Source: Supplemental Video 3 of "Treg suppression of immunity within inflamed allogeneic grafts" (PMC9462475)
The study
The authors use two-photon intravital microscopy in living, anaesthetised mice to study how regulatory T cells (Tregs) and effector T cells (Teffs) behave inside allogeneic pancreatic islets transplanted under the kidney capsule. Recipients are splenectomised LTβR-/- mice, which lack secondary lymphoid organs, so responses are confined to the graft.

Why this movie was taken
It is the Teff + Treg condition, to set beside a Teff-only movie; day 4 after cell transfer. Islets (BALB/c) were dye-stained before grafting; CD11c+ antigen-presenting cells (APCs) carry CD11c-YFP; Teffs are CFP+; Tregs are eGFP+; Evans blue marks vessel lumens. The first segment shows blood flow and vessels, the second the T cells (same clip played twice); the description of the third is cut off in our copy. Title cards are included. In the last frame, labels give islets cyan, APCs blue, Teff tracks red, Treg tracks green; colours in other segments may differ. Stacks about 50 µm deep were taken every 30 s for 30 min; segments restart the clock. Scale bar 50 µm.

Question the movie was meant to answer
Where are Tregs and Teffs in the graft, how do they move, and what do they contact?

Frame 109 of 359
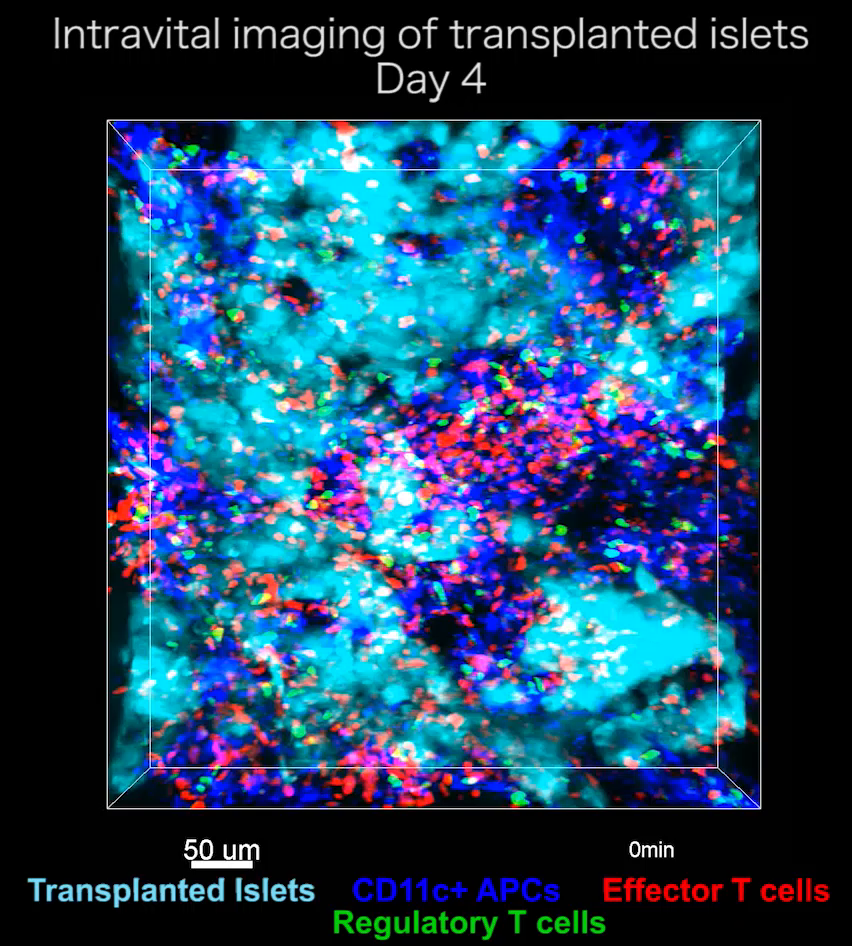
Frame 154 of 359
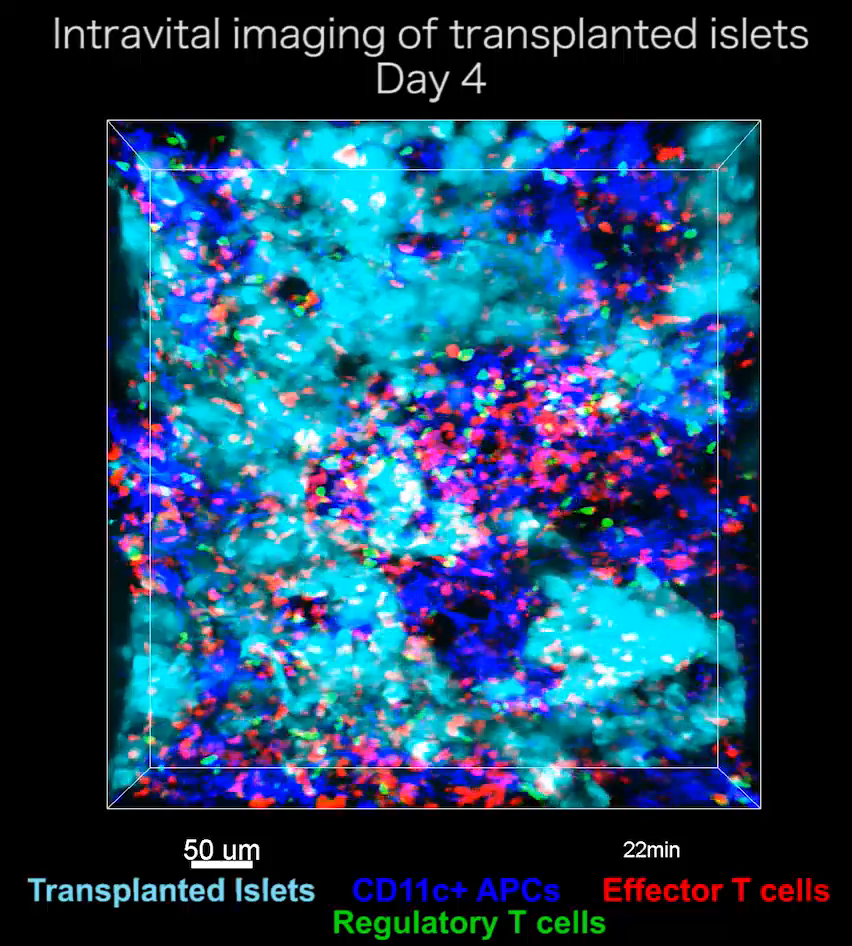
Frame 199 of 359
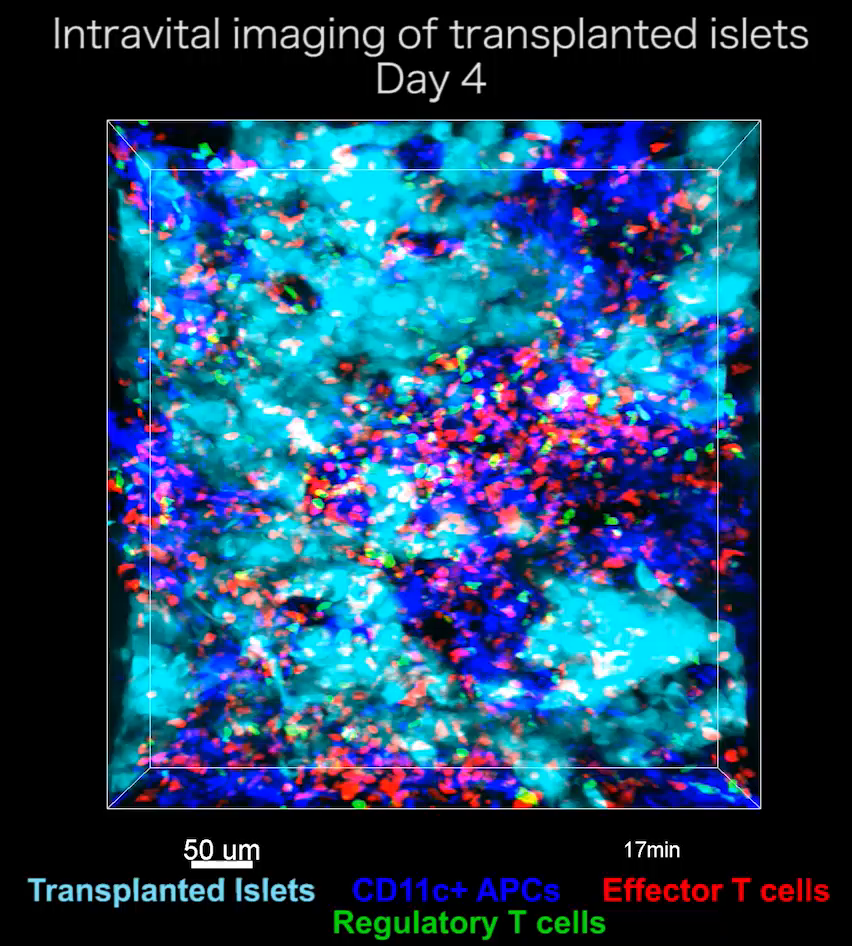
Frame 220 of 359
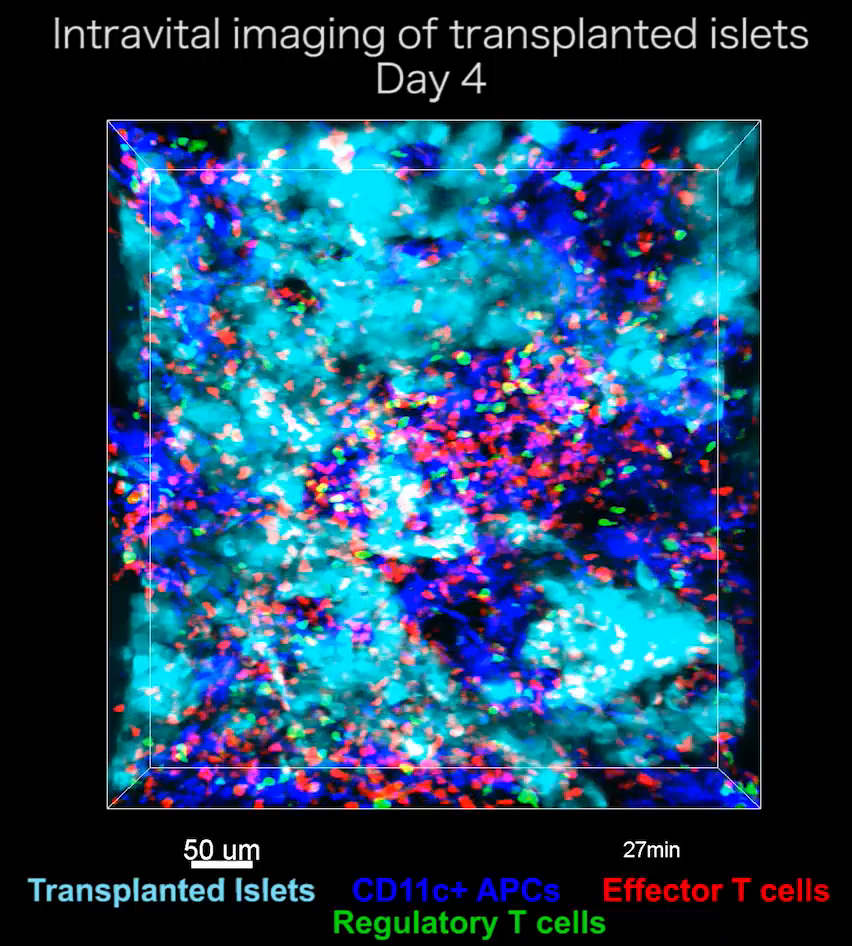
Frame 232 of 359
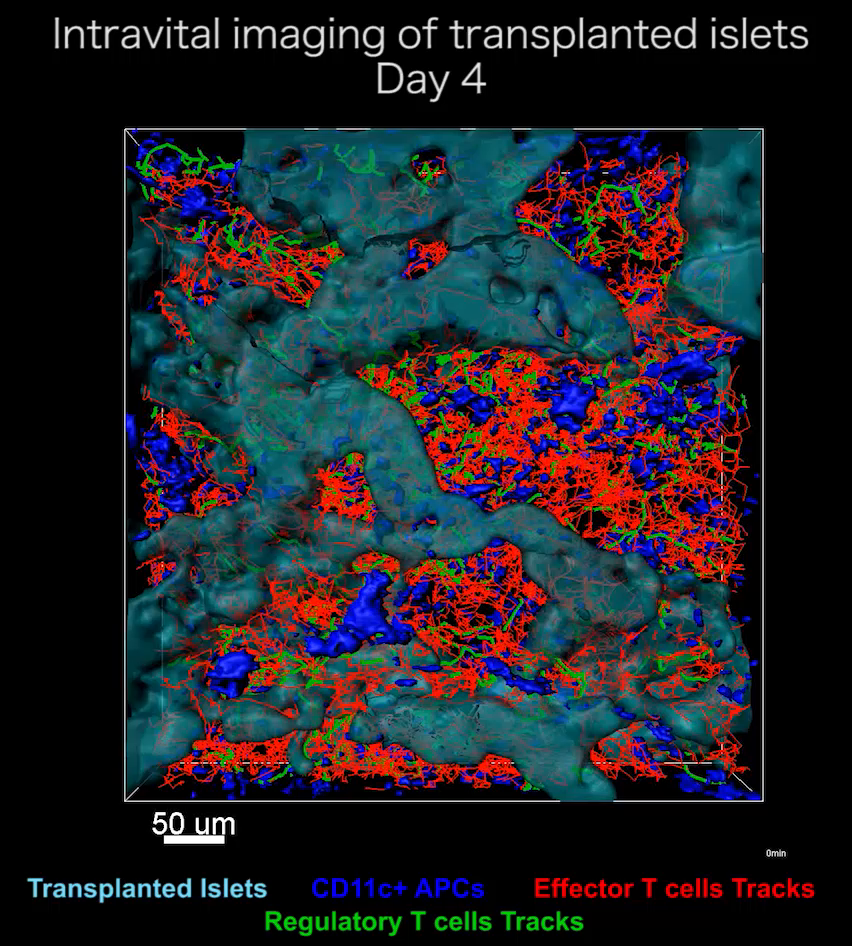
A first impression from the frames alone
One Treg stays arrested over a vessel while a second crawls past it. Seen: one Treg stays within about 15 µm for the whole 27 min clip (played twice) while the surrounding T cell pattern turns over many times. A second Treg moves more than 40 µm and passes close by without stopping. The held cell's position matches the trunk in the vessel segment. Inference: it may be held on the vessel wall, inside the lumen, or by a perivascular APC, which would place one Treg at a site of T cell entry. In NOD islets, perivascular CD11c+ cells lie close to T cells arrested in vessels (PMC6365440). One cell cannot establish a behaviour class.

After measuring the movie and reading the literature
One slow Treg overlies a graft blood vessel
In one transplanted-islet movie, one regulatory T cell stayed within about 16 micrometres for 27 minutes in line with a large blood vessel while another crawled past, but the flat view cannot show whether it touched the vessel, and long-stayed spots were not reliably more common over vessels.

What is seen: one Treg stays within 19 px (16 um) in 56 of 56 frames, 27 minutes, over the horizontal vessel trunk above the large islet, while islet drift is below 2 px. It rounds up, stretches and extends protrusions, as a living cell does. A second Treg lingers to its left, then travels about 42 um, passing about 10 um away and slowing again. The void over the star-shaped trunk holds no such cell. The second play is a replay.

The overlap with the vessel is real in projection: the segments register within a pixel, and the cell lies along the trunk's lower edge, inside the mask in 55 of 56 frames.

What is untested: whether it touches the vessel. The view flattens about 50 um, T cells and vessels are in separate segments, and the rotating segment omits vessels. Wall, lumen and superposition cannot be separated.

Does stillness go with vessels? For Tregs in this movie, persistent sites do not: 9 of 45, 4 of 21 and 2 of 12 lie on broad vessel, against 8.4, 3.9 and 2.2 expected. Two measurements lean the other way. Five-minute dwell is higher on vessels (18.2% against 12.0%), only partly matched by a density control (4.7% against 1.8%). In movie 1, Teff sites lean towards vessels at two thresholds (20 of 91, 22 of 110) but weaken when compared with where Teffs are detected, and vanish at the strictest one (15 of 103). In the main movie Teffs show no such lean. A small effect is possible; none is established.

Is it held by an APC? Its edge is within 3 um of APC signal in 94.5% of frames, but random placements nearby score 92.7%, so projection cannot answer. Fig 3A, which shows this same volume, has no visible track at its mapped position, and draws the passing Treg's apparent track as not contacting APCs or Teffs (by eye).

In the text and figures examined, the authors do not analyse vessels and arrest. Their Fig 6F already contains low-displacement Tregs. T cells arresting near perivascular CD11c+ cells is known in NOD islets, and Tregs meeting perivascular dendritic cells in tumours. What remains is one cell in one graft. Raw stacks with Evans blue and eGFP together would settle its depth; several grafts would be needed for enrichment.

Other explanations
1. Treg held on or crawling along the outer vessel wall, with or without a perivascular APC: about 30%. For: narrow track along the vessel axis (19 x 7 px), at the edge; a second Treg follows the same axis; the higher dwell on vessels. Against: no depth; sites not enriched. APC holding: for, APC signal beside it more often than at random trunk positions (94.5% vs 72.5%); against, no more than nearby tissue (92.7%), and no APC-contact track found at its place in Fig 3A.

2. Arrested inside the lumen: about 5%. For: projected inside the mask in 55 of 56 frames. Against: edge position, Teff overlap, no evidence of the same plane.

3. Dead or autofluorescent object: about 5%. Against: changing shape, protrusions and a slow 16 px shift.

4. Several cells swapping identity: about 5%. Possible at frames 115 and 148-152; a green object is present in every frame of a low-density zone.

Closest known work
Nearest: PMC6365440 (opened, passages): in NOD islets, transferred T cells arrest inside vessels near perivascular CD11c+ cells and extravasate slowly. Same idea; differs in autoimmune islets, effector-type BDC-2.5 T cells and resolved vessel position.
PMC12882814 (opened, passages): in tumours, Tregs contact perivascular CCR7+ DCs (median 8.9 min in untreated Ccl22-/- mice). Same cell type and niche; differs in tumour, not graft.
PMC9462475 (opened; source): Treg-APC engagement in the same grafts; no vessel analysis found.
PMC4643016 (abstract only): perivascular arrest of CD8 T cells in cerebral malaria.
Left as new: one Treg, in projection, over an islet-allograft vessel.

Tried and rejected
The star-shaped trunk void at (440,620) was not the reader's site. The second play is a replay, not a repeat. Depth from segment 3 was not recoverable. My first draft favoured an APC-held cell; the random-placement control removed that support. Treg site enrichment on vessels was not found; dwell leaned the other way. Main-movie Teff sites: 8 of 60, 4 of 54 and 0 of 37 on broad vessel, against 6.7, 6.0 and 4.1 expected. Detection by colour favours cells off islets and APCs, which may favour vessel areas. Detections are not independent, so p values are a guide only.

